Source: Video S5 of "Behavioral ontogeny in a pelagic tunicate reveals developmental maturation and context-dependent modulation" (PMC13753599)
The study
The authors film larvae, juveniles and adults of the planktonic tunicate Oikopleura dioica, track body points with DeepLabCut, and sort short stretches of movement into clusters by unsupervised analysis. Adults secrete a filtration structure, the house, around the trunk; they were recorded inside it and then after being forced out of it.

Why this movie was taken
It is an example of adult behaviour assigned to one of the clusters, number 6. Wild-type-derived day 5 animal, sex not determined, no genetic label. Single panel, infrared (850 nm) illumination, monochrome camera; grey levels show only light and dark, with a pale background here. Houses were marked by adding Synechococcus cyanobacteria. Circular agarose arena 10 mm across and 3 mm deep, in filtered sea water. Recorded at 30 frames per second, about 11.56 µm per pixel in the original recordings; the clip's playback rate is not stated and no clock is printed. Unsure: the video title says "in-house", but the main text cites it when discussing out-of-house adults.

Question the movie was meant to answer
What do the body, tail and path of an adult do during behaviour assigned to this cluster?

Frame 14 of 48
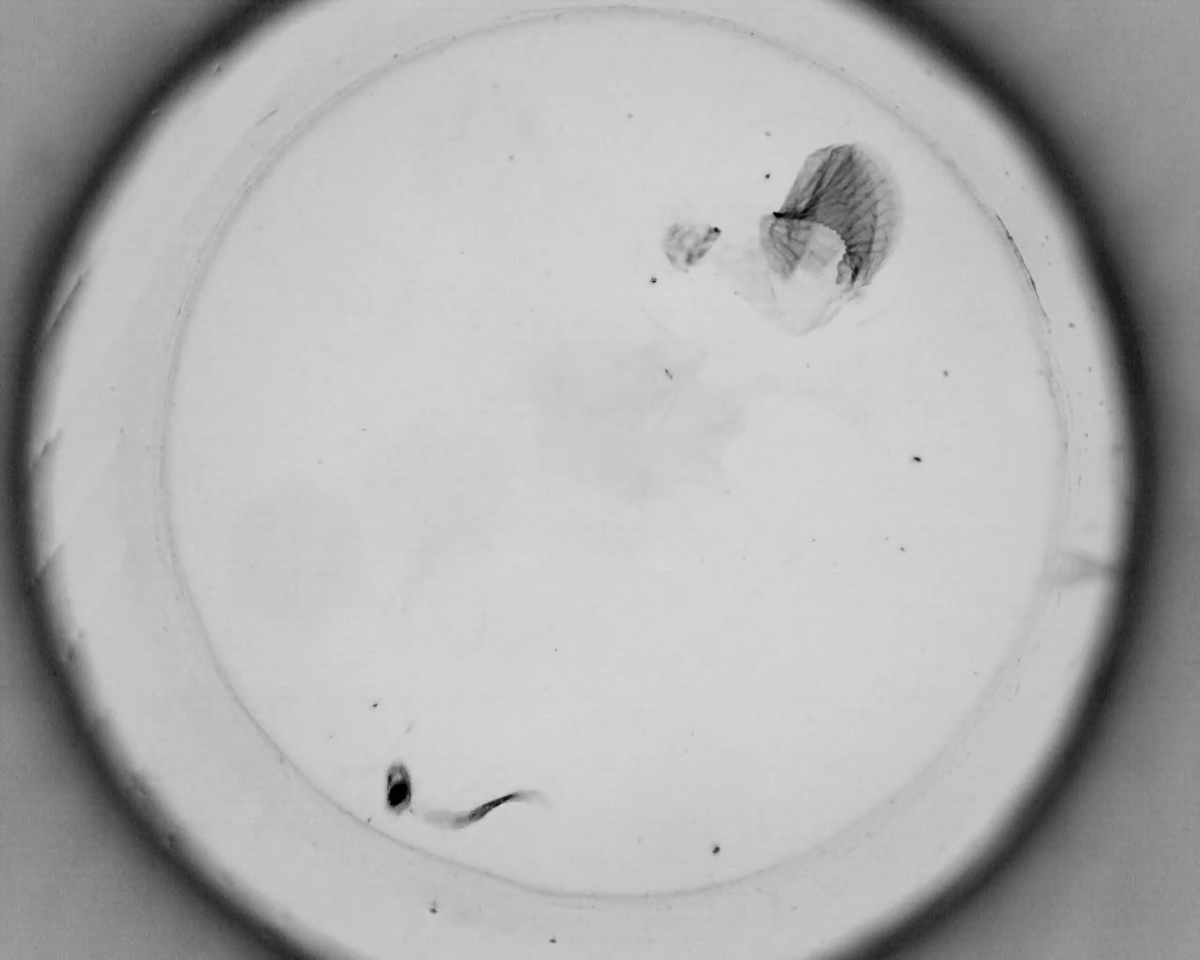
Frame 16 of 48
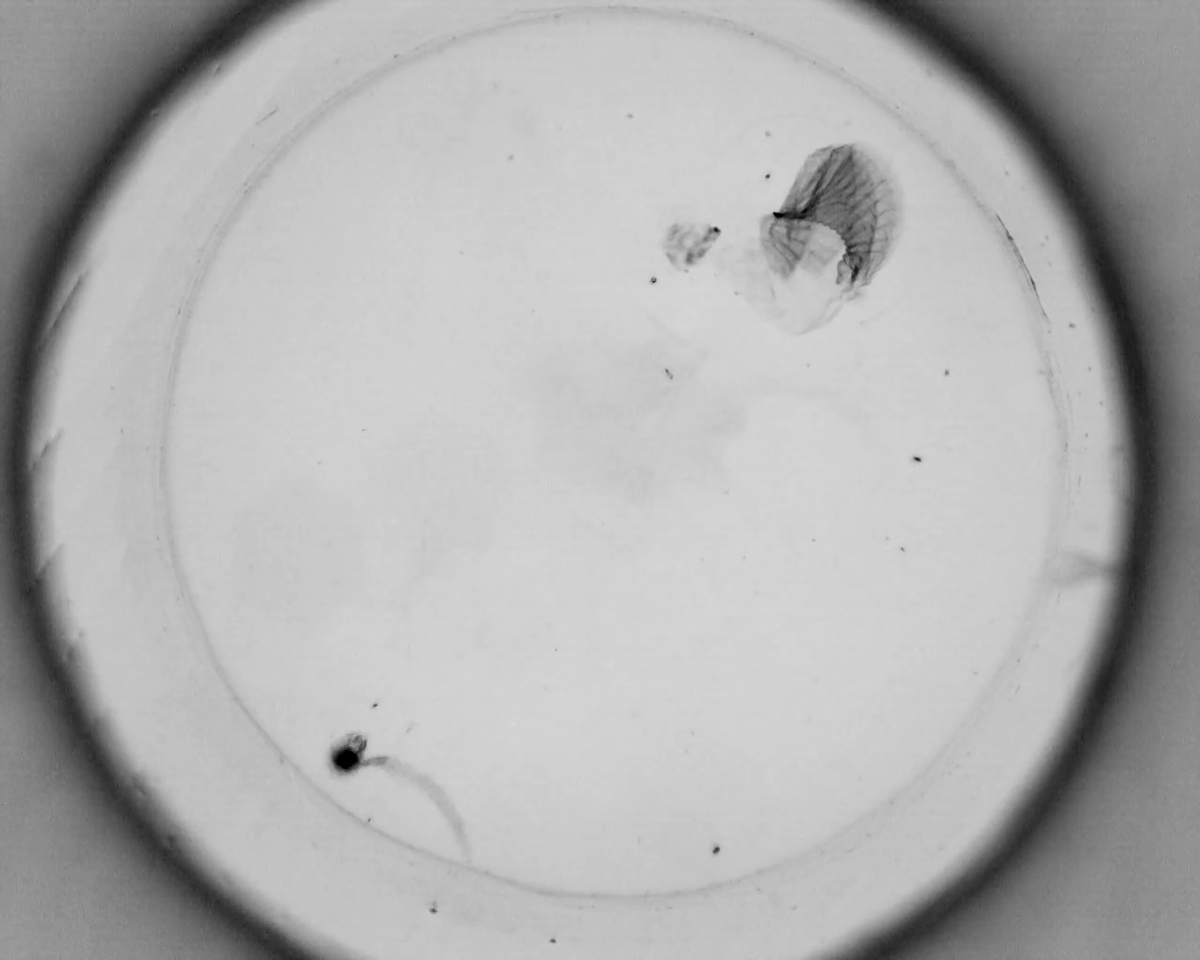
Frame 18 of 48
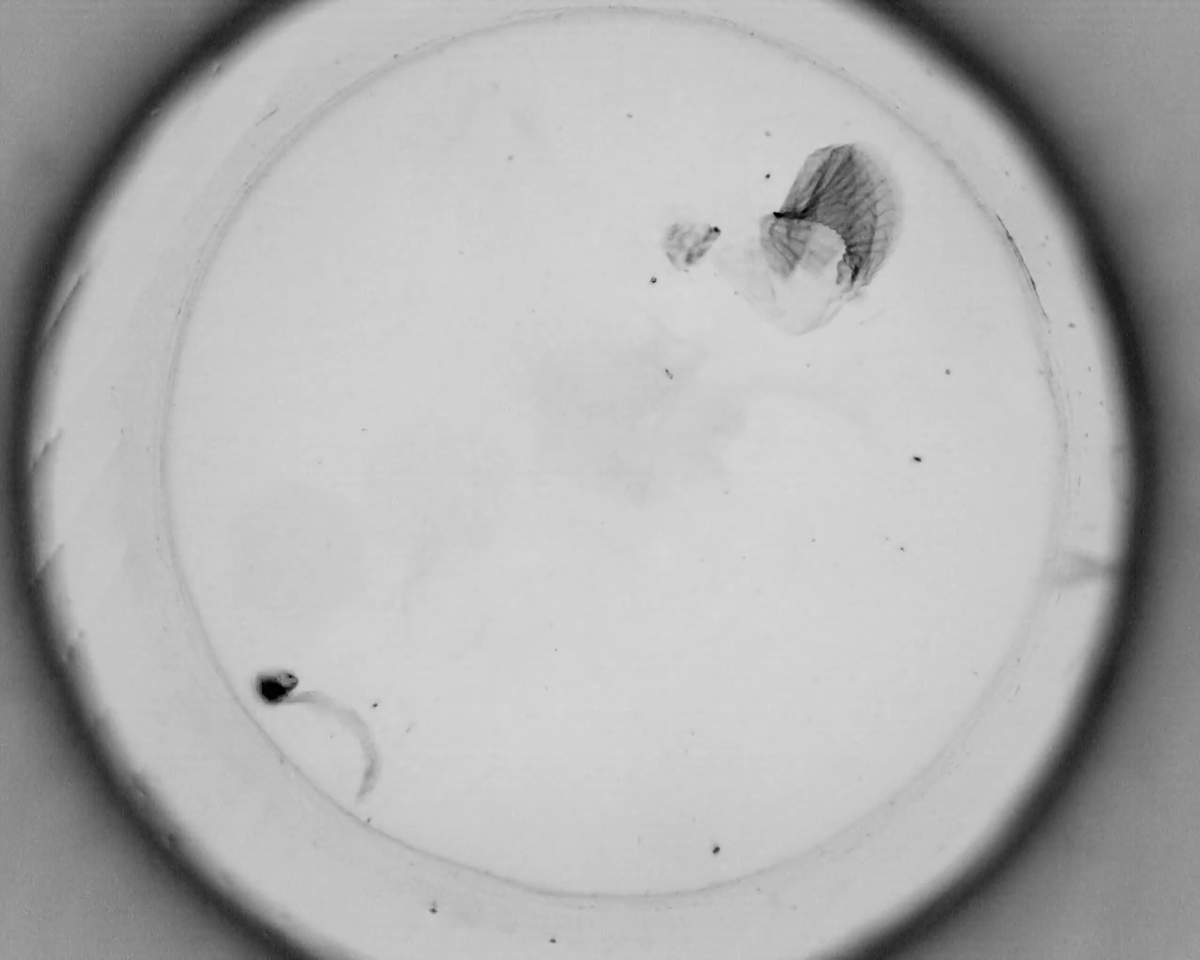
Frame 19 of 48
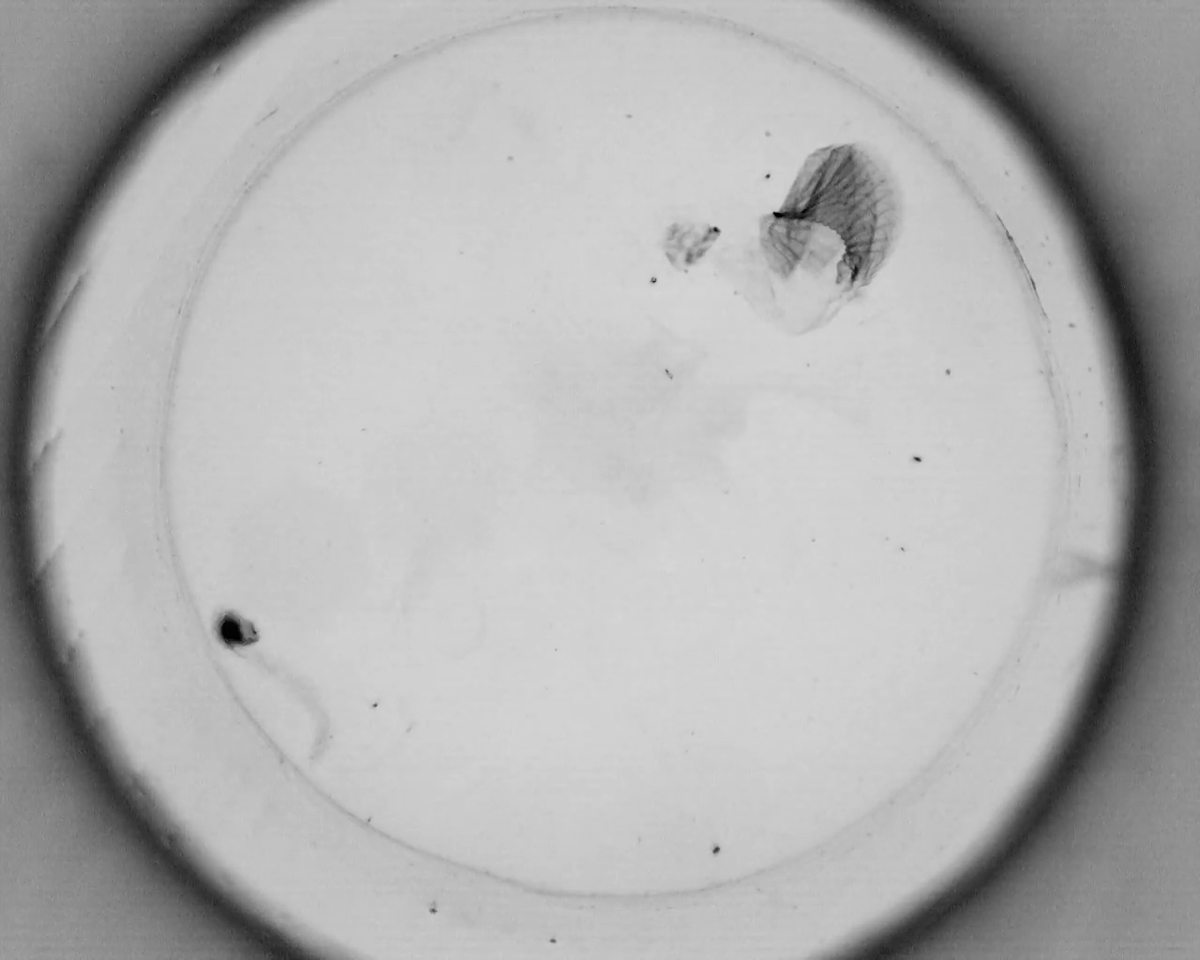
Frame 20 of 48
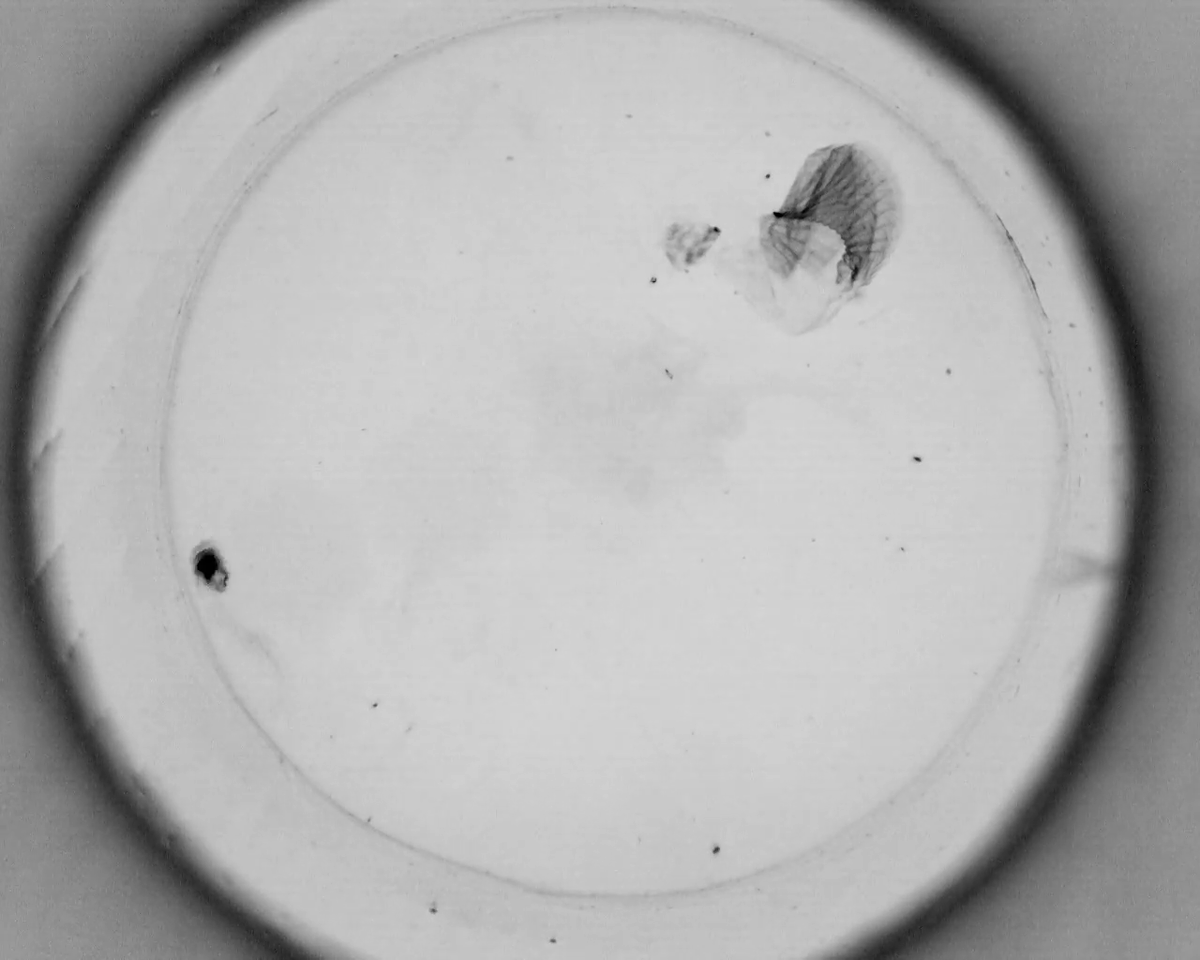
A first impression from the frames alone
The apparent tailward bend is too slow to propel the animal, so it is probably a stroboscopic alias. Seen: the trunk advances about 0.5 to 0.8 mm per frame. The peak of the tail arch shifts tailward relative to the trunk, yet still moves forward over the arena floor. Established: an undulating swimmer gains thrust only if its bend wave passes backward along the body faster than the body moves forward, so the bend should slip backward relative to still water. Inference: the smooth tailward progression cannot be the propulsive wave. At least one unseen beat probably falls between frames, with beat rate near a multiple of the capture rate. This weakens the notes' reading of one bend followed tailward and means per-frame tail kinematics used for clustering may be aliased.

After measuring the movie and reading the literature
Slow tail wave is probably a camera artefact
In one sprint of this small swimmer the visible tail bend moves forward with the animal, so it cannot be the stroke that pushes it, and the likeliest reason is that the tail beats too fast for the camera, which was not tested directly.

The decisive test, filming such a sprint at several hundred frames per second, cannot be run here, and the clip carries no clock. What follows concerns one sprint of one animal.

An adult Oikopleura outside its house swims with a ribbon tail. A swimmer of this kind gains thrust by sending bends down its tail faster than it moves forward, so against still water each bend should slip backward. The first reader noticed that here it does not. That is correct: from frame 16 to 19 the trunk steps 44, 57 and 70 pixels and the crest of the tail arch also moves forward in three of three steps, by 36-57 pixels, under ten choices of tail end-points. The 'smooth tailward progression' is overstated: the crest is nearly fixed on the tail until the last step.

The animal speeds up during these frames, while water friction should stop a coasting trunk within about half a frame at 30 frames per second (estimate). So thrust is probably produced by movement that these pictures do not show. The discarded house and most specks stay still during the run, but they may be stuck to the floor, so flow is not excluded.

Is the camera too slow? In another out-of-house movie, yes: none of 28 fast frame pairs keeps its tail shape, and neighbours are no more alike than distant frames. A third movie has only three fast pairs, too few. Within this clip the evidence is mixed. A first comparison suggested that tail shape was lost here too, but it was misled by the tail swinging round. With rotation removed, 7 of 12 fast pairs keep their shape, and the arch persists over about six frames. Close matches also turn up by chance: 9 of 110 distant pairs.

A beat close to one cycle per frame would freeze the arch while the animal accelerates; I give that 50%, and undersampling of any kind 70%. A truly held arch with thrust from twisting out of the image plane was not tested and remains possible. The rate of about 30 beats per second is inference and depends on an unverified frame interval.

The source paper computes tail-beat frequency from 30 frames-per-second video and uses it in clustering; I found no sampling caveat, and the supplementary figures opened show no time-resolved tail wave. Cluster 6 stands out by speed and acceleration, so its main description need not fail. High-speed work reports 3-11 beats per second inside the house.

This is a methodological caution, not new biology.

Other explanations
Probabilities are for this episode; with 50% for one beat per frame they sum to 100.
1. Irregular fast beating, frames alike by chance (20%; also undersampling). For: after rotation 9 of 110 distant fast pairs in the main movie reach 0.9, so chance matches are not rare. Without rotation it was 0 of 108, but that test was too strict. Against: matches in a row, 15→16 to 17→18 all at 0.94 or more.
2. Real slow in-plane motion with thrust from out-of-plane tail twisting or another unseen stroke (15%). For: ribbon tail, single top view, persistent shape. Against: nothing measured; untested.
3. Held posture while coasting (8%). For: persistent shape, modest smear. Against: speed rises; stopping time about half a frame at 30 fps, shorter still relative to the frame if frames were skipped.
4. Carried by water (5%). For: none seen. Against: during the run the discarded house shifts at most 0.35 px and most specks stay within 2 px (28-32 of 36); resting drift is 0.1-0.5 px/frame in most of frames 34-46. House and specks may be stuck to the floor, so water flow is not excluded.
5. Tracing or compression artefact (2%). Against: stable over ten cut-offs, visible in raw frames.

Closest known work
Nearest: PMC10688231 (opened by passages). Same: O. dioica tail waves, filmed at 125-1000 frames/s, free swimmers called hard to film. It gives in-house beats of 2.96, 6.49 and 10.82 per s at 5, 15 and 25 °C in 1-day-old animals. Differs: no free-swimming beat rate in the passages read, no sampling test; age and context differ from the day-5 swimmer here.
PMC13753599 (source, opened): 30 fps FFT of tail beat, no caveat found.
PMC6382837 (opened by keyword): Ciona larva tracking; 1 Hz low-pass on speed to remove undulation noise; nothing on aliasing in passages read.
Kreneisz & Glover, cited by the source for tail movements, was not available: unchecked.
Left as new: only that this specific clip shows a forward-moving arch during acceleration. Aliasing itself is textbook.

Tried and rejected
Trunk-centred similarity as proof of undersampling in the main movie: rejected, because rotation of the whole tail lowered it; with rotation removed 7 of 12 fast pairs stay similar. The statement that such matches never occur by chance: withdrawn (9 of 110). Motion blur as a speed gauge: inconclusive, tail twisting also changes width. Trunk edge sharpness gave no clean exposure time. House and specks as flow tracers: still, but perhaps stuck. Duplicate frames: none in mmc20/mmc21, no zero-difference pair in main.

